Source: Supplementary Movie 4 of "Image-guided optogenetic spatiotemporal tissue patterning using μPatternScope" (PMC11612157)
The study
The authors build a projector system that attaches to a microscope and casts software-controlled light patterns onto cultured cells, and pair it with mammalian cells engineered to respond to blue light.

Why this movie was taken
It is part of the characterisation of the cell line CHO-K1 ApOpto (Chinese hamster ovary), a clone carrying a blue-light gene switch designed to express a constitutively active human caspase-3. A 2D culture was lit continuously with a gradient of blue light (maximum about 175 µW/cm²); the text does not say which side of the field is brightest. This movie is the GFP channel (green), a single panel; GFP is expressed constitutively and marks cells carrying the switch. Companion movies show brightfield and a dead-cell stain. Widefield imaging, 4X objective with 1.5X extra magnification, one image every 30 min for 24 h; the printed clock runs from 00:00 to 24:00 (hours:minutes). No scale bar is visible in the frames.

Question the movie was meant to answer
How do the cells respond over time to different intensities of blue light across the field?

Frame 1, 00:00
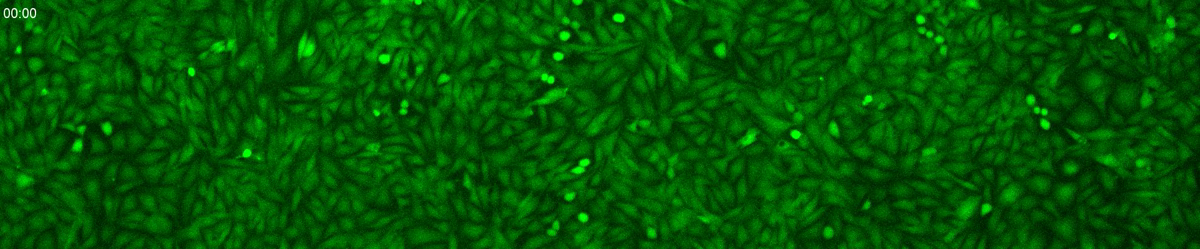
These CHO-K1 cells carry a gene switch that turns blue light into a death order. Light should start transcription of a caspase-3 that is already active. Normally caspase-3 waits as an inactive precursor until initiator caspases cut it, so this design skips the upstream checkpoints. Once enough enzyme builds up, it should cleave cytoskeletal and nuclear proteins, and the cell should shrink, round up and detach. Because the caspase must first be transcribed and translated, I expect a lag, probably of hours, and the gradient asks how light dose sets the timing and extent of killing. Constitutive GFP marks the switch-carrying cells, so here it reports their presence and shape rather than caspase activity.

At 00:00 the population looks healthy: spindle-shaped and polygonal cells form a nearly continuous, well-spread sheet, much the same along the field except for some larger, dimmer cells toward the right end. Cells differ modestly in GFP, probably through both expression and thickness. Scattered among them, singly or in small clusters, are compact, very bright round cells. Rounding stacks more cytoplasm in the light path, so they could be in mitosis, loosely attached or dying spontaneously; GFP alone cannot separate these. The companion dead-cell stain of the same field is absent from nearly all of them, so most are alive and many are probably dividing. They are a baseline, present before the light could have produced much caspase.

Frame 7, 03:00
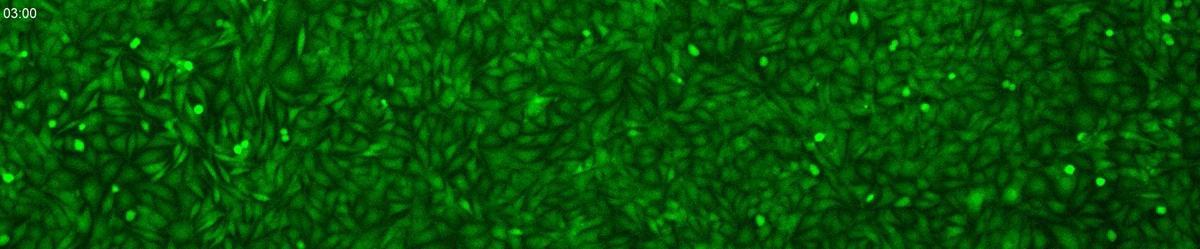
Over these three hours most of the sheet keeps proliferating, while the cells toward the left end show what may be the first response to light. By 03:00, and faintly from 02:30, cells there look narrower and brighter with darker gaps between them, whereas the middle and right remain closely packed. Retraction would concentrate cytoplasmic GFP in a thicker cell body, so this could be early caspase-3 cutting cytoskeletal and adhesion proteins. The delay would fit transcription and translation, and would suggest, tentatively, that the left receives more light. Local motility could look similar, and few cells have clearly been lost.

The rounded cells noted at the start can now be partly sorted. Several round up, appear as a pair within about 30 to 60 minutes, then dim as they flatten back into the sheet, as expected of mitosis. A few stay compact for hours and are more likely dying or poorly attached. Rounding alone therefore does not report killing.

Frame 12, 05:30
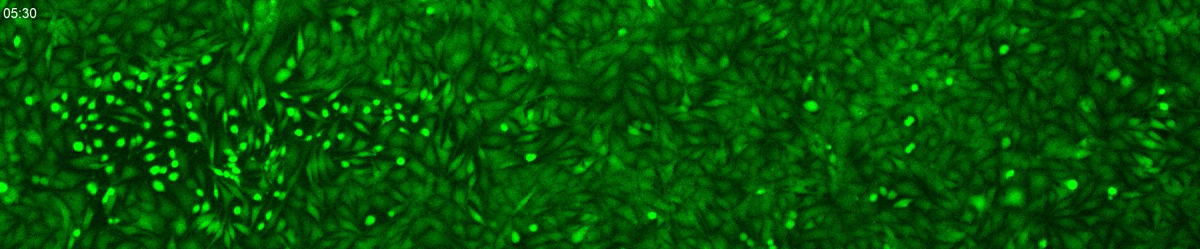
The cells toward the left are now collapsing together, so the retraction suspected at 03:00 has become a clear response. A few round up by 03:30-04:00, many more follow from 04:30, and by 05:30 dozens of compact bodies sit apart with dark gaps between them. Most hold their place and stay rounded instead of pairing and flattening, which argues against mitosis or simple motility. Probably each cell crosses a caspase-3 threshold at its own time, depending on how fast it makes the enzyme, and then loses its cytoskeletal support and adhesions. The bodies keep their GFP, but that does not mean their membranes are tight: in the companion dead-cell stain of this field, roughly half already carry clear SYTOX Blue signal by 05:30 and more carry a faint one. The small dye typically becomes detectable within an hour of rounding, so the membrane is leaky to it while the larger GFP is still held in.

The response starts in a patch a little way in from the left edge and within about half an hour involves a neighbouring group toward the middle, roughly as a falling light dose would predict. Yet it is patchy: cells above, below and at the far left edge remain spread, so uneven light or differing cell sensitivity probably contributes. Elsewhere the sheet persists and divides; toward the right, one large rounded cell becomes two. A long-compact cell there gains a small bleb-like body, possibly spontaneous death.

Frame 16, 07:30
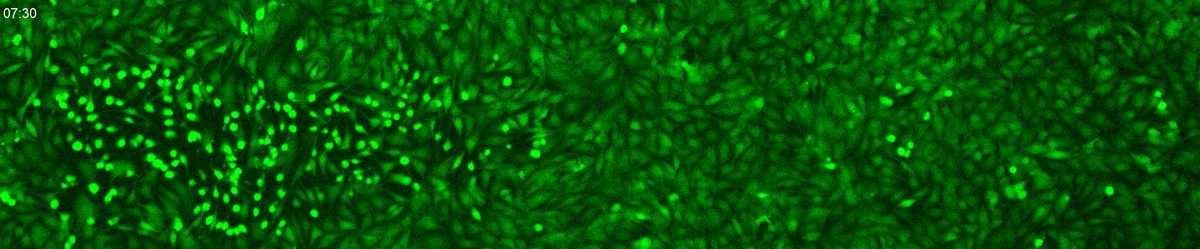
Caspase-driven collapse is recruiting more cells and moving toward the middle, while cells that rounded earlier stay rounded. By 07:30 the gaps among the left-hand cells hold more compact bodies, and the adjoining group has filled in. From about 07:00 a smaller cluster just short of mid-field also retracts, with a dark space opening around it. This order fits cells at lower light taking longer to accumulate enough caspase-3; a spreading death signal is possible, but the patchiness gives it no clear support. Few bodies fade or leave, so shape collapse clearly precedes any loss of GFP or attachment. Spread cells still border the affected zone above, below and at the far left.

The right side keeps cycling. One very large cell rounds fully by 06:30, then splits into two and apparently three or more lobes that dim and begin to spread by 07:30. That resembles multipolar division of a probably polyploid cell more than apoptotic blebbing. The small cell above it stays compact throughout, consistent with sporadic death.

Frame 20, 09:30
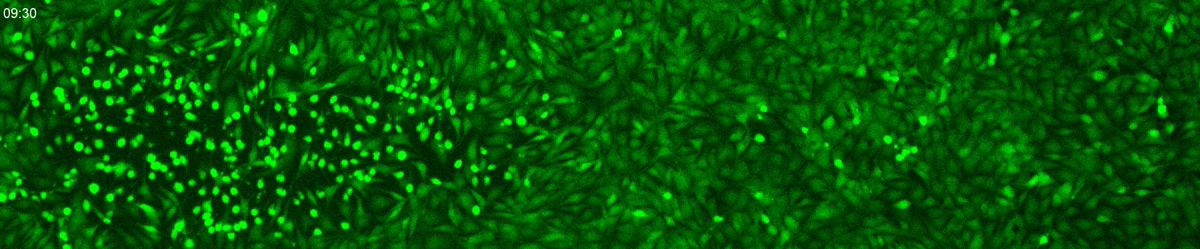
Caspase-driven collapse is now mostly filling in the affected zone, with only a modest advance toward mid-field, and the earliest-collapsed cells are beginning to lose their GFP. Several cells in the intermediate group shorten from tapered to compact within about an hour, next to neighbours that stay spread. This supports an abrupt, cell-by-cell threshold after a variable lag, and argues against a death signal passed between neighbours. Small GFP-bearing specks persist beside some shrunken cells, probably apoptotic blebs or cytoplasm left behind by retracting processes. Most bodies remain bright and attached, although by 09:30 more than four-fifths of them carry the companion dead-cell stain. Their membranes therefore already admit a small dye, and holding on to GFP marks an intermediate, partly permeable stage. In the first-hit patch, several members of a row of bodies dim to faint remnants between 08:30 and 09:30, leaving a small dark gap.

Toward mid-field, cells at the border look slimmer with wider gaps, perhaps an early retraction like that seen on the left at 03:00. Beyond them, the sheet is intact and dividing: two cells round at 08:00, appear as pairs by 08:30, then dim into the sheet. A small cluster farther right stays compact for the full two hours and carries the dead stain, so it is isolated death rather than division.

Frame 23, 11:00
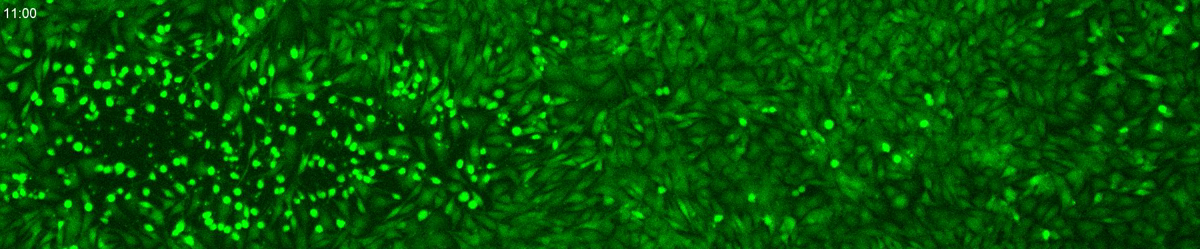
The earliest-responding cells are now passing from collapse to loss of their contents, about six hours after they rounded. Within the left-hand zone, individual bodies lose their GFP, many over one to three frames, while touching neighbours stay bright, and a nearly empty patch opens by 11:00. Most dim in place and leave faint specks, and in the companion dead-cell stain the dead nuclei generally stay where the bodies faded, so leakage in place, not detachment, explains most of the loss. The dye had entered these bodies about four to five hours before the GFP left. Membrane failure therefore seems to proceed in steps, first admitting a small dye and later releasing a protein. In other cells dying by apoptosis, pores also form gradually during secondary necrosis, helped by caspase-3-activated gasdermin E [PMC8720079]; whether that happens here is untested. GFP loss is staggered like the rounding, so each cell probably runs its own clock.

New collapse continues alongside: a spread cell below the clearing patch rounds between 10:00 and 10:30 and stays compact, while a stain-free neighbour that is round at 10:00 is a pair by 10:30 and dims by 11:00, probably a division. A few more compact bodies appear at the border toward mid-field, which advances only slightly. Beyond it the sheet stays confluent, and a new pair of bright round cells near mid-field by 11:00 is probably a division. The long-compact cluster farther right also loses members, supporting sporadic death.

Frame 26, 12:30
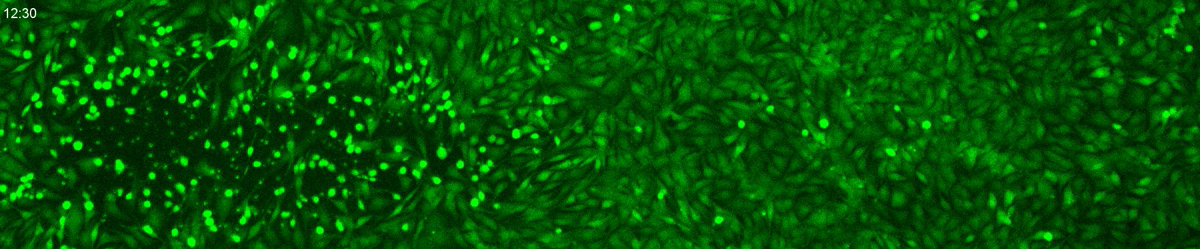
GFP loss is now outpacing new rounding in the left-hand zone, so the dying population is moving into its terminal phase. Many individual bodies stay bright and then fade over one to three frames, leaving a small faint remnant in place, and the cleared patch widens; a minority fade over several hours. Drops beside neighbours that stay bright argue against bleaching as the cause. Because these bodies already carry the companion dead-cell stain and their stained nuclei stay put, the fade is best read as a late step, GFP escaping from cells long permeable to the small dye, rather than the first breach of the membrane or detachment.

Late responders are still appearing. One spindle cell in the clearing thins and then shortens over 90 minutes, until by 12:30 it is a compact body trailing a beaded process. This suggests its adhesions and cytoskeleton are giving way hours after its neighbours' did. A few dim, spread cells persist there, perhaps making too little caspase.

The border near mid-field barely moves. Beyond it the sheet holds, and the bright pair seen there at 11:00 dims into it by 11:30, supporting division.

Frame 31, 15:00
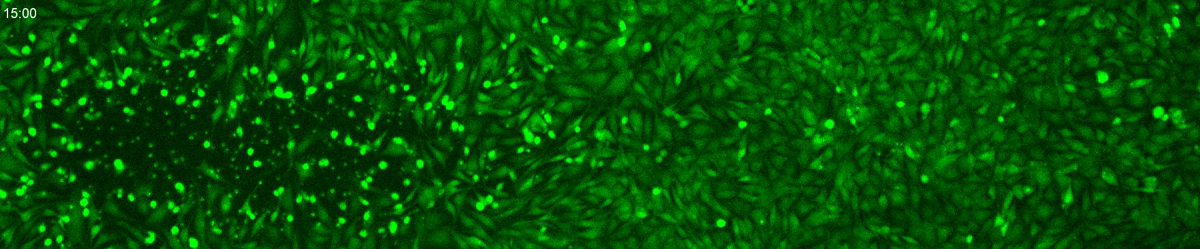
The left-hand zone is now thinning out through death while a minority of its cells remain viable enough to divide. Rounded bodies keep losing GFP: one stays bright until 14:30 and is only a faint remnant by 15:00, as expected when a cell long permeable to small dye finally releases its protein. A spread cell contracts from 13:00 to a compact body by 14:00 and stays compact, another late caspase responder.

Among these bodies, though, a spread cell balls up by 14:00 without taking up the companion dead-cell stain, and two tapered cells occupy its place by 14:30. A second probable division occurs nearby at 13:00-13:30. These survivors strengthen the idea that some cells sit below the lethal caspase-3 threshold, probably through weak switch expression or shading, and they may repopulate the gap.

Toward mid-field, killing is picking up rather than stalling: bright cells continue to round along the border, and stained cells in the strip on its far side about double from 12:00 to 15:00. The border is therefore creeping inward, as expected if lower light needs longer to build a lethal dose, while the sheet beyond stays confluent. Farther right, one large, angular bright cell contracts between 13:30 and 14:00 and remains nearly round to 15:00, either a slow mitosis or sporadic death.

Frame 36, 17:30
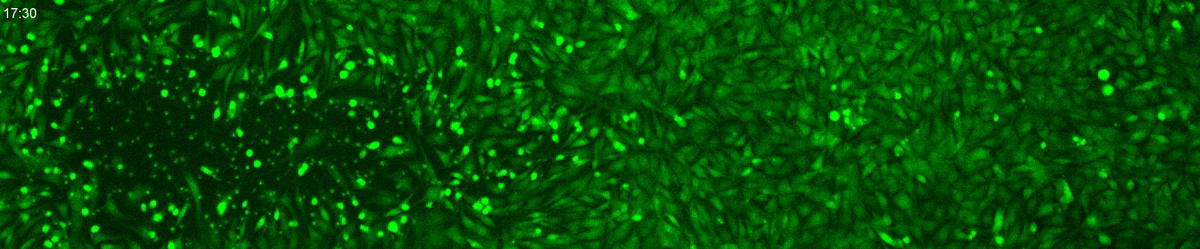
Late leakage keeps clearing GFP from caspase-killed cells in the left-hand zone, while survivors at its left margin appear to spread into the vacated space. One large, bright body there, already stained by the companion dead-cell dye at 15:00, holds its GFP until 17:00, then by 17:30 is a faint halo beside a small bright remnant while the dye signal briefly swells. That is consistent with a late rupture, perhaps of one of two touching corpses. Many others stay compact and bright throughout, so this step remains asynchronous.

Along the same margin, a broad, dim cell extends a thin sheet between the corpses, and another flattened cell becomes clear just below by 16:30. Lost contacts and freed substrate probably permit this spreading, which suggests too little active caspase to dismantle adhesion. Nearby, a compact body dims between 15:30 and 16:00 beside a faint spread cell that was already there; the body carries the dead stain before and after, so this is a corpse losing its GFP next to a survivor.

Near mid-field, cells keep rounding and staining at a steady pace, so the border creeps inward, while the sheet beyond stays confluent. Farther right, the large cell remains round and stain-faint, and a second cell beside it rounds up gradually by 17:00; the first does not shrink, so a neighbour is rounding rather than this being a clean division.

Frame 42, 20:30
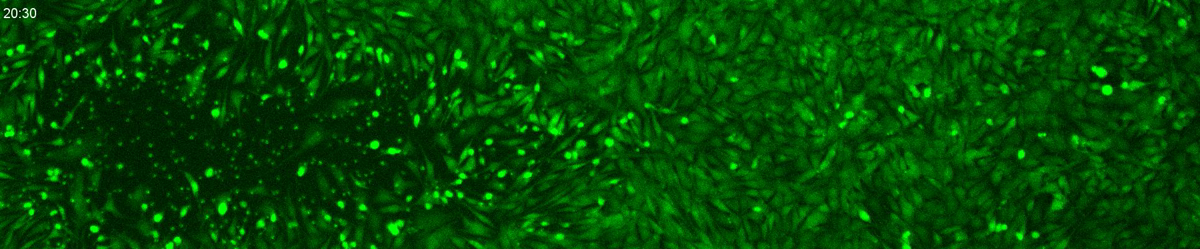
Late GFP loss now dominates the left-hand zone, and surviving cells are moving into the space it opens. Compact bodies that kept GFP for hours go one at a time: the largest stays bright until 19:30 and is a faint halo with specks by 20:00, while another dims at 19:30 before disappearing. This supports asynchronous, late release of cell contents; the companion dead-cell stain shows most dead nuclei still in place, so the apparent clearance is mainly loss of GFP rather than removal of corpses.

A slender, dim cell advances steadily into the clearing over the three hours, so its adhesion and motility machinery still works, probably because it has made too little caspase-3 so far. A broad, dim cell also moves in from the left margin. When an elongated bright body is lost at 19:30, a dim, spread cell becomes clear in its place. A faint glow was already beside it, so a survivor may have lain under a corpse.

Toward mid-field, about as many cells newly round as in the whole left-hand zone, so the active edge of killing has shifted there and the border moves slowly inward. This fits a lower dose that lengthens the lag. The large round cell farther right looks lobed by 20:30, but a small stained body has come to lie against it since about 19:30. The cell itself remains round after more than six hours with little stain, so arrested mitosis is more likely than death.

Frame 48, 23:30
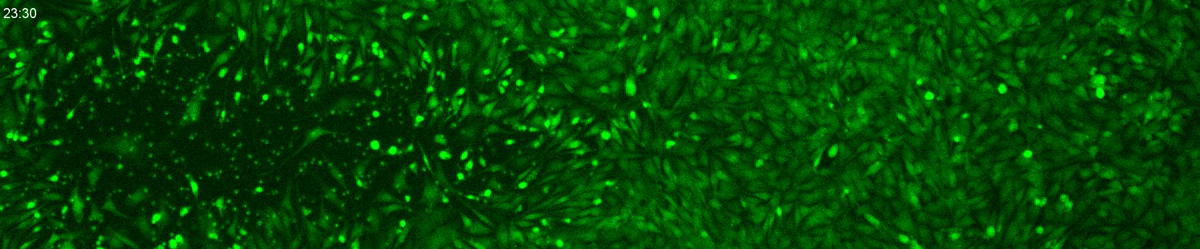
Several apparent survivors inside the left-hand zone now collapse, so staying spread this long had not meant escaping death. The slender cell that had been advancing shortens by 21:30 and by 22:30 is a small compact body on a thin thread. The spread cell uncovered beside it at 19:30-20:30 is a compact body with a tail by 21:30, and two cells just above it also shorten. They probably accumulated caspase-3 slowly and crossed the lethal level 15 to 18 hours after the first wave. Other cells remain motile: a broad, dim cell from the left margin and another from the upper edge travel over the remnants into the clearing, so their adhesion and crawling machinery still works. Older bodies keep losing GFP one by one, while others stay bright.

Near mid-field, slim, loosely packed cells continue to round and take up the companion dead-cell stain, so the border still creeps inward.

Farther right, the lower of the two round cells stretches into a rod by 21:30, still free of the stain, then re-rounds by 22:30 and becomes faintly stained by 23:00, so it was alive while changing shape and is now probably dying. The long-rounded upper cell dims and broadens by 23:00 with little stain of its own, which favours delayed mitotic exit and respreading, although partial leakage from a dying cell could look similar.

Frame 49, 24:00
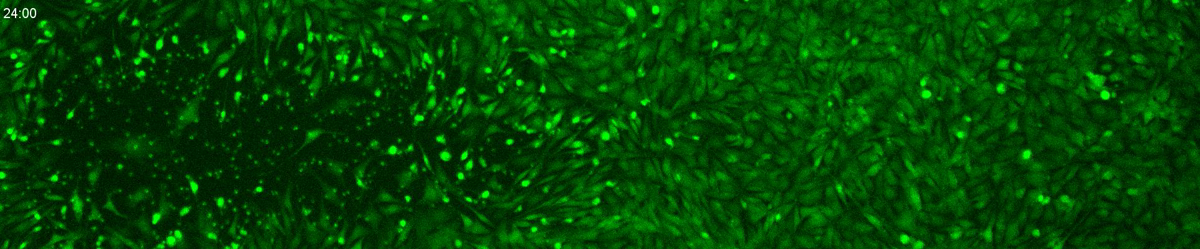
Caspase-driven death is still claiming new cells after 24 hours of light, so the affected zone has not reached a fixed end state. Within this single interval, a spindle cell at the upper edge of the clearing pulls in its long processes and becomes a compact, brighter body, leaving a small GFP-bearing fragment where its lower process ended. It probably crossed its lethal threshold about 18 hours after the first wave. Nearby, one compact body is reduced to faint specks and a touching pair is largely lost, so late GFP release also continues. Broad, dim cells remain attached within the clearing, but the late collapse warns that some apparent survivors may only be slow responders.

Beyond mid-field the sheet stays confluent. The round bodies that lie together as close pairs there carry the companion dead-cell stain, so they are sporadic deaths coming into contact rather than clear divisions. The lasting left-to-right difference supports dose-dependent killing, with lower light mainly delaying it; these frames do not measure the local light dose or show whether a safe dose exists.

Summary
Blue light makes these CHO-K1 cells transcribe an already active caspase-3, so each cell's fate should depend on how much enzyme it accumulates. Constitutive GFP shows cell presence and shape, but not caspase activity, and it is a late and insensitive guide to membrane failure. At 00:00 the sheet was nearly continuous. Cells toward the left may have begun retracting by 02:30-03:00, and dozens had rounded by 05:30, a lag consistent with transcription and translation. Rounding spread toward mid-field by 07:30, cell by cell, as expected if lower light delays a lethal threshold. Companion dead-cell stain entered most bodies within about an hour of rounding, yet they kept GFP for about five to six hours. From about 09:30 they lost it, mostly in place, and the GFP-poor clearing widened to the end. The border crept inward throughout, reaching about mid-field by 24:00. Some cells inside the zone stayed spread, moved or divided, but several of these collapsed at 21:30-24:00. The right half stayed confluent, with divisions and a slow accumulation of sporadic deaths.

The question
The movie answers this partly. Cells respond in a graded order: collapse begins on the left (03:00-05:30), reaches cells nearer mid-field later (07:30-15:00), and is still advancing there at 24:00, while the right half remains a confluent sheet. The contrast between 00:00, when both sides were similar, and 24:00 supports killing that is faster and more complete at higher light, with lower light lengthening the lag. At 24:00 the dead-cell stain marks about 300 bodies in the left two-fifths of the field and about 60 in the right two-fifths. The light direction is inferred from the response itself, however, and no local dose is shown, so no threshold intensity can be read; because the border is still moving, 24 hours does not show whether a safe dose exists. There is no unlit or switch-negative control here, and neither GFP nor the stain proves caspase-3 caused the deaths.

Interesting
Cells under apparently similar light differ in fate: some round by 05:30, some near 24:00, and a few remain spread, move or divide. This is clear, but the cause is uncertain; switch expression, cell-cycle stage or shading could contribute. Late collapse of a cell that had been migrating shows that some survivors are only slow. A caspase-3 activity reporter plus single-cell tracking would test this, and re-illuminating regrown survivors would reveal heritable resistance.

Death appears stepwise: rounding, dye entry within about an hour, then GFP loss about four to five hours after the dye, with the dead nucleus usually left in place. I am confident of the order, and moderately confident that it reflects secondary necrosis in which the membrane passes small molecules before proteins. In other cells, pores form gradually at this stage with help from caspase-3-activated gasdermin E [PMC8720079]. Tracers of several sizes, with and without gasdermin E, would test this.

The dying zone starts as an island: cells above, below and at the far left edge stay spread while the centre collapses. They are delayed rather than spared, because the far left edge carries many stained bodies by 24:00, although the upper margin still holds more spread cells. Light may be uneven or peak inside the field, or survivors may migrate in. I am fairly sure of the shape and the delay, not the cause. Mapping intensity and rotating the pattern would distinguish these.

